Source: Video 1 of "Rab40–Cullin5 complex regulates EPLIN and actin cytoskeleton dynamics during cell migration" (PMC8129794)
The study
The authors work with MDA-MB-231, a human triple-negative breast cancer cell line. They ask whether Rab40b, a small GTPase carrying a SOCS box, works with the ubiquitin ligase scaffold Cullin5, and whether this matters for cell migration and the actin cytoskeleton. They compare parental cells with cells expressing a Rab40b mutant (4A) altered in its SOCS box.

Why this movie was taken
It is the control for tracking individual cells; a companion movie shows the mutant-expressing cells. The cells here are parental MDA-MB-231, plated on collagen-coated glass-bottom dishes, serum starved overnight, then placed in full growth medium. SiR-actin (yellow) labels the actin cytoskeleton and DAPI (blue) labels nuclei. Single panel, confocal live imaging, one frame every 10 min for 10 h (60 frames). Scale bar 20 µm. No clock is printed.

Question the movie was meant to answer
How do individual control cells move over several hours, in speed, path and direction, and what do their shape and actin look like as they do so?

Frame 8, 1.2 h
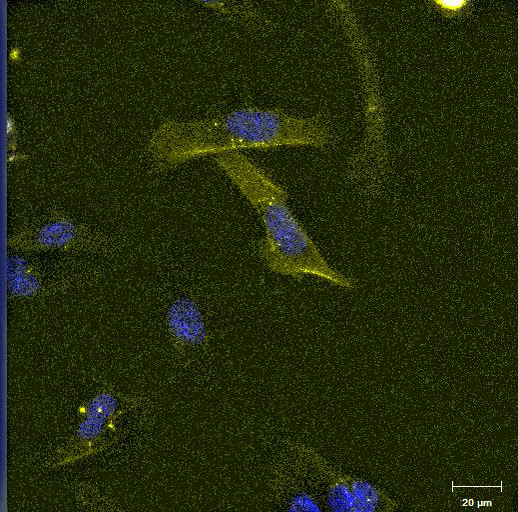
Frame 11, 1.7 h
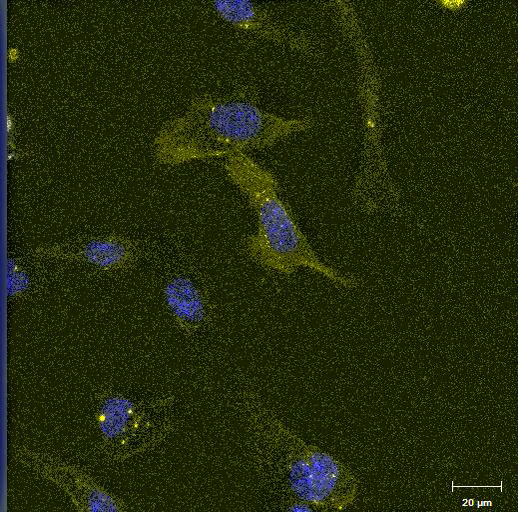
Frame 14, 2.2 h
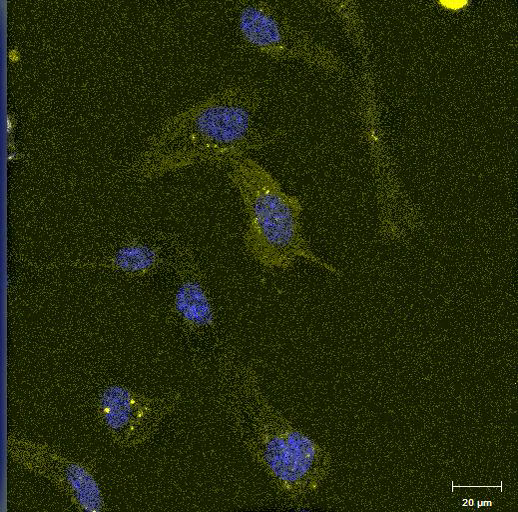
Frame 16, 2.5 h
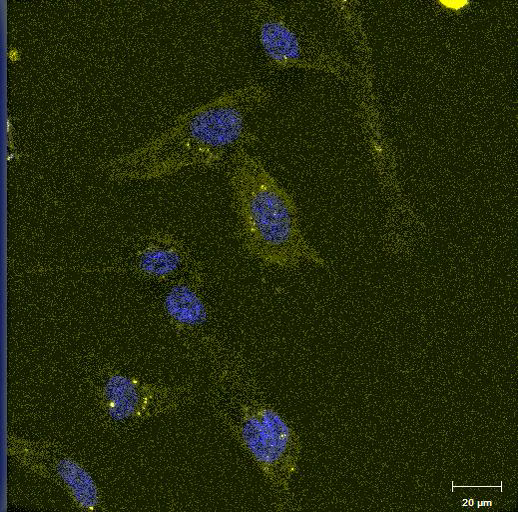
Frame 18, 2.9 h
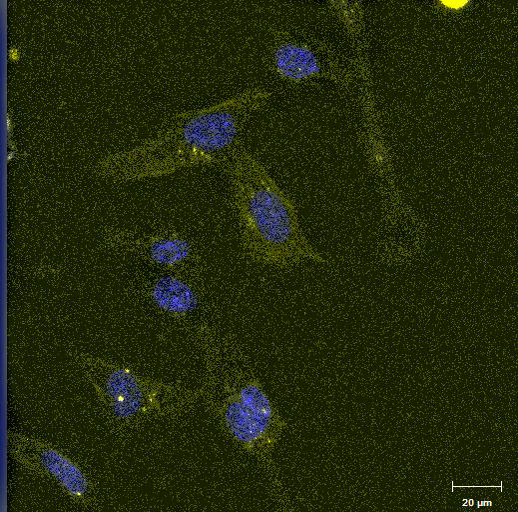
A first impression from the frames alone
Several cells use one corridor: the left-margin cell retraces its own outbound path, another cell follows it out, and the notched cell converges on it. Seen: the left-margin cell crawls inward at about 1.0-2.5 h trailing a very long thin tail; a faint straight line is still traceable toward the margin at 2.2-2.5 h. After meeting the central cell it returns, and by eye its nucleus stays within roughly 5 µm of its outbound line for tens of µm. The central cell turns into the same corridor at 3.4-3.7 h and follows it to the margin, also within about 5 µm. The notched cell bends from its earlier oblique course into nearly the same line and ends within about 10 µm of it. The notes treat this as cells sharing a heading, but the shared path was laid by a cell going the opposite way. Known: some other cell types bias their movement along matrix or membrane they deposited earlier. Inference: the tail, retraction fibres or altered collagen could act as a two-way track that others also use. With so few cells, coincidence, collagen alignment or following of the cell ahead remain possible.

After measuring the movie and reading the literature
One cell retraces its path behind another
One breast cancer cell crawled in, met another cell, turned around and went back almost along its own line; it did so close behind that other cell, and the thin tail it had left lay elsewhere and was not followed, so a shared two-way track is not shown.

The claim of a two-way track rests on three cells in one movie; 1 of 3 truly retraces. The deciding tests (a return without a leader, labelled footprints or collagen, many fields) cannot be run on this material.

The small-nucleus margin cell (A) crawls 53 µm inward, meets the central cell (B) and turns by about 176° at frames 19-20. From frame 22 its nucleus goes back over its old line with a median separation of 1.1 µm and a maximum of 3.8 µm; counted from frame 20 the maximum is 7.5 µm. Nuclear size keeps the two cells distinct, and debris shows little stage movement. So the retracing is real.

B crosses the line obliquely, from 10 µm on one side to about 6 µm on the other. The notched cell (C) touches the line near frame 41 and then departs to 8 µm. With nuclei about 12 µm across, 'one corridor' mostly means bodies in a queue.

The long thin tail is visible, but it slid off A's own path before fading around frames 18-21. A's return runs 4-11 µm from it after the first three frames, and B and C mostly farther. The visible tail is not the guide; an invisible footprint is not excluded.

A simpler account is following. B slides past A and leads left; A reverses and stays 14-20 µm behind until frame 35, and C closes in. A simulated follower that only aims at B stays a median 1.6-2.0 µm from A's real path from any start at frames 20-25. With B's exit varied by ±60°, such a follower lies within 5 µm of the old line in 44% of cases, but within 1.25 µm in only 9%.

Evidence against this reading: A's fit to its own line is slightly tighter (1.2-1.5 µm), and its headings match simple reversal a little better (median error 10°) than the bearing to B (16°) over 18 steps. Following and memory are therefore not separated. Cell G returned up to 21 µm off its outward path, but turned only 122° and began close to it, so it counts little. Adhesion between A and B was not tested.

The mutant movie shows chained cells and small back-and-forth movements, and a tail that by eye nobody reused.

The paper plots only averages (Figs 2, S1). Footprint memory in MDCK and Caco2 cells is the nearest known result; trail following and cohesive MDA-MB-231 pairs are also known. What is left is one event, probably contact following with approximate retracing.

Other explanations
1. Invisible footprint under A's earlier body path, read by A (1 of 3 cells): for, median 1.1 µm fit, 2 of 360 rotations of the return as good, heading test above. Against, line chosen post hoc, pursuit nearly equals it, B crosses and C leaves the line. Cell G came back up to 21 µm from its outward path, but its net turn was only 122° and its first eight return frames were <5 µm, so it is a weak counterexample. About 20%.
2. Coincidence plus shared leftward heading: with B's exit rotated ±60°, a pursuing A stays within 5 µm (median) in 44% of cases, but within 1.25 µm in only 9%; B itself within 5 µm in 19%. D and E also move left. About 12%.
3. A's visible tail or retraction fibre as track: against, 4-11 µm off A's return and farther off B and C. About 3%.
4. Pre-aligned collagen: not imaged, cannot be tested; other tracks run in many directions. About 5%.
5. Stage drift or identity swap: excluded by debris and nuclear areas.

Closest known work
Nearest: PMC8257581 (opened): MDCK and Caco2 cells, mildly RPE1, leave long-lived footprints that bias them back over visited ground on 1D/2D patterns; same retracing, but isolated cells and other cell types. Left as new here: at most one MDA-MB-231 retracing during contact, mechanism unknown.
PMC7190671 (opened): HT1080 follow deposited exosome trails; trail imaged, 186 cells.
PMC9091308 (opened): MCF10CA breast cancer cells make hyaluronan/vesicle trails used by followers.
PMC10431708 (opened): MDA-MB-231 follow tracks left by fibroblasts; same line, tracks from another cell type.
PMC8491951 (opened): MDA-MB-231 doublets stay together and rotate; same line and cohesive pairs, no path reuse.
PMC7213982 (abstract only): contact following locomotion in Dictyostelium.
PMC5161303 (abstract only): collision outcomes include reversal, sticking, walking past.

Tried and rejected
Tail as guide: tail line fitted and compared with later paths, rejected. Identity swap: rejected by areas and single-frame views. Drift: rejected. Persistent corridor in the actin channel: profiles flat by f21-22, but SiR-actin would miss matrix or actin-free membrane. Rotation null: favours tight retracing, but post hoc and ignores the leader, so pursuit was tested too. Heading comparison: does not separate the two models. Cell G as counterexample: kept only as weak.

